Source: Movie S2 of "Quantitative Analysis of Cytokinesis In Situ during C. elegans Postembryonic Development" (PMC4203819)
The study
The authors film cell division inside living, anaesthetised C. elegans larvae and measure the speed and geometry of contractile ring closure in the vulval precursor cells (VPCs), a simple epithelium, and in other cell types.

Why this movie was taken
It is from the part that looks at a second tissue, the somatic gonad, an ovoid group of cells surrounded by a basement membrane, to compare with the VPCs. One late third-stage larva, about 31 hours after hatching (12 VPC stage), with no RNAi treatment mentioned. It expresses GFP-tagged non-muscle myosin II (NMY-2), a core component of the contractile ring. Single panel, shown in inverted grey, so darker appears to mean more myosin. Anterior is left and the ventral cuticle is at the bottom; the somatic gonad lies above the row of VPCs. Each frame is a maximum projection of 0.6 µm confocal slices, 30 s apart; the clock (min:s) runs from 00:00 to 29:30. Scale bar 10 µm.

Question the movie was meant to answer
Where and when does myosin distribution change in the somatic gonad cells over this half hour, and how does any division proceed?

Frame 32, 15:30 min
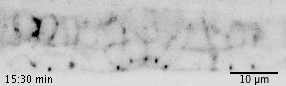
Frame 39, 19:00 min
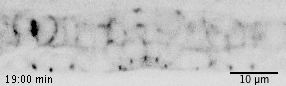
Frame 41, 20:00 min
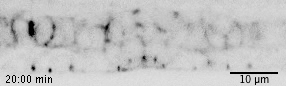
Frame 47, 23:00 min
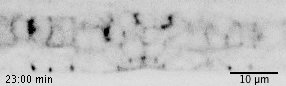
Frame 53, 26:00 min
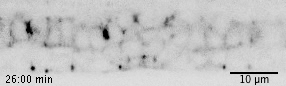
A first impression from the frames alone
Gonad furrows drift anteriorly over the VPC layer, most at the anterior end. Seen: the anteriormost gonad furrow moves roughly 2 µm anteriorly from 15:00 to 29:30, while the anterior VPC remnants below stay almost fixed. The posterior margin of the dividing pair moves a similar amount. The second furrow moves about 1.3 µm from 17:30, and the anterior mid-gonad ring less than 1 µm. All are rough readings from the sheets. Whole-larva drift would carry both layers together. Inference: the gonad may be sliding or extending along the basement membrane, with divisions along the body axis adding length. Daughter repositioning or slight rolling of the larva could contribute.

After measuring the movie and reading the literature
Gonad drift largely shared with neighbouring tissue
In one living worm larva the front of the developing gonad drifts about 1.5 to 2 µm headward over cells of the future vulva, but tissue above the gonad and the rear vulval cells also drift headward, so most of the movement need not be the gonad sliding, and only a small extra stretch at its front is left unexplained.

The cause of this drift is untested: it would need registered 3D stacks, a membrane label, blocked division and more animals. My own check of tissue above the gonad came out mixed.

What is seen, in one animal: 12 of 12 gonad features move headward between about 15:00 and 28:30, by 5.4-10.7 px (1.1-2.2 µm) at the anterior end and 2.0-4.4 px further back, while 4 of 4 anterior VPC foci stay within 1.5 px. A second tracking method agrees. So the first reader's observation holds.

It is incomplete, however. The VPC layer is not a fixed ruler: 4 of 4 central and 2 of 2 posterior foci also move headward, the posterior ones by about 5 px, more than the gonad above them. The VPC row shortens along the axis while the gonad lengthens. Anterior foci make the gonad look like the only mover.

Tissue above the gonad moves too. Four of four dorsal bands shift 4.7-8.2 px headward, and 5 of 6 peaks in that band move 6-10 px between frames 38 and 58. The gonad is therefore not sliding alone through a still animal. Yet the match is imperfect. The anterior gonad exceeds the dorsal band over it by 3.6 px (range 1.7-4.8), the posterior gonad lags it by 4.9 px, and fitted onsets are spread over frames 25-48. This rules out simple translation and leaves about 0.75 µm of anterior excess unexplained. The depth and identity of the dorsal tissue are inferred.

Division as the motor is unlikely for the 1 pair measured: it travels as a block without lengthening, mostly after its ring has closed. Bending is unlikely, since apical foci stay level. Roll, tilt and focus change remain open.

My best reading, about 55%, is a headward shift of the interior of the anaesthetised, agarose-mounted larva, with VPC convergence and a mid-gonad that lags, perhaps tethered at the vulva. Some anterior growth may add to it (about 25%).

All five figures of the source paper were viewed; Figure 5 shows this experiment as ring speed and symmetry, and neither figures nor passages read report displacement. The nearest opened paper, PMC5061546, describes membrane sliding at the vulva, which this unlabelled movie cannot test. Movie S1 cannot score the gonad. The result is mainly a caution about registration, with a small unresolved stretch at the front of one gonad.

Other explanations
1. Anterior gonad elongation (arm or germline growth) adding to the shared drift: about 25%. For: anterior excess of 0.75 µm over local dorsal tissue, range excluding zero; positive gonad slope. Against: the posterior gonad does not move posteriorly, and the anterior arm's end is out of view.
2. Divisions along the axis adding length: about 5% as main cause. Against: the anterior daughter pair travels as a block, edge to edge about 39 to 36 px, and most drift follows its ring closure. 1 of 1 pair measured; blocked-division test not possible. Some of the ring's 2.2 µm may be midbody repositioning.
3. VPC convergence (vulval morphogenesis): contributes at the centre and rear (6 of 6 foci move anteriorly, slope p=0.0005). It cannot explain the anterior gonad, where VPCs stay still. Figure 1G shows no significant change of VPC tissue length between stages; my 2.6% shortening is below its scatter, so it neither supports nor excludes this.
4. In-plane bending: under 5%. Opposite strains fit, but apical foci at x=49, 118, 226 stay level (about 6 px sagitta expected, my estimate), and the dorsal band does not lengthen.
5. Roll, tilt or focus change: about 10%, untested in a projection. Changing depth could replace the structures seen.
6. Stage drift or noise alone: excluded, since layers move by different amounts.

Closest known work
Nearest: PMC5061546 (opened, passages). Linked ventral and gonadal basement membranes slide over vulval and uterine cells during uterine-vulval attachment, and vulval cells also appear to move. Same: relative shifts between these tissues. Differs: widening of a gap at the vulva, with labelled membrane; here an anterior-weighted drift with no membrane label. Left as new: at most the 0.75 µm anterior excess in one animal.
PMC8327290 (opened, passages): gonad length grows steadily through L2 and early L3; no registration to VPCs, hours not minutes.
PMC11488634 (opened, passages): gonad elongation, mainly L4 to adult distal end.
PMC8783044 (not opened, abstract only): anchor cell and vulval lumen.
PMC10328527 (not opened, abstract only): uterus-seam adhesion withstanding independent tissue movement, a different tissue pair.

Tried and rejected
- My first claim of one shared onset at 18:30: fitted onsets run from frame 25 to 48 in the gonad, so it is withdrawn.
- My first claim that the reader's refutation was met: the dorsal tissue shifts, but without the gonad's gradient, so it is only partly met.
- One-step matching of frame 31 to late frames: hit its search limit with correlations 0.2-0.6; replaced by chained matching and ridges.
- Posterior VPC foci in row kymographs were hidden by the scale bar; re-done.
- Frame 1 to 2 jump (12.4 against about 6) excluded.
- A dorsal spot at (69,4) fades near frames 36-38; not used. One of six dorsal peaks, at (138,7), was lost. Dorsal band rows 4-8 at x=55-105 are uninformative (5-95% -10.4 to 0.2).
- Top block at x=180 (-15.5 px) and x=150 are entered by dividing gonad cells; not used.
- Movie S1 as control: unusable for the gonad.

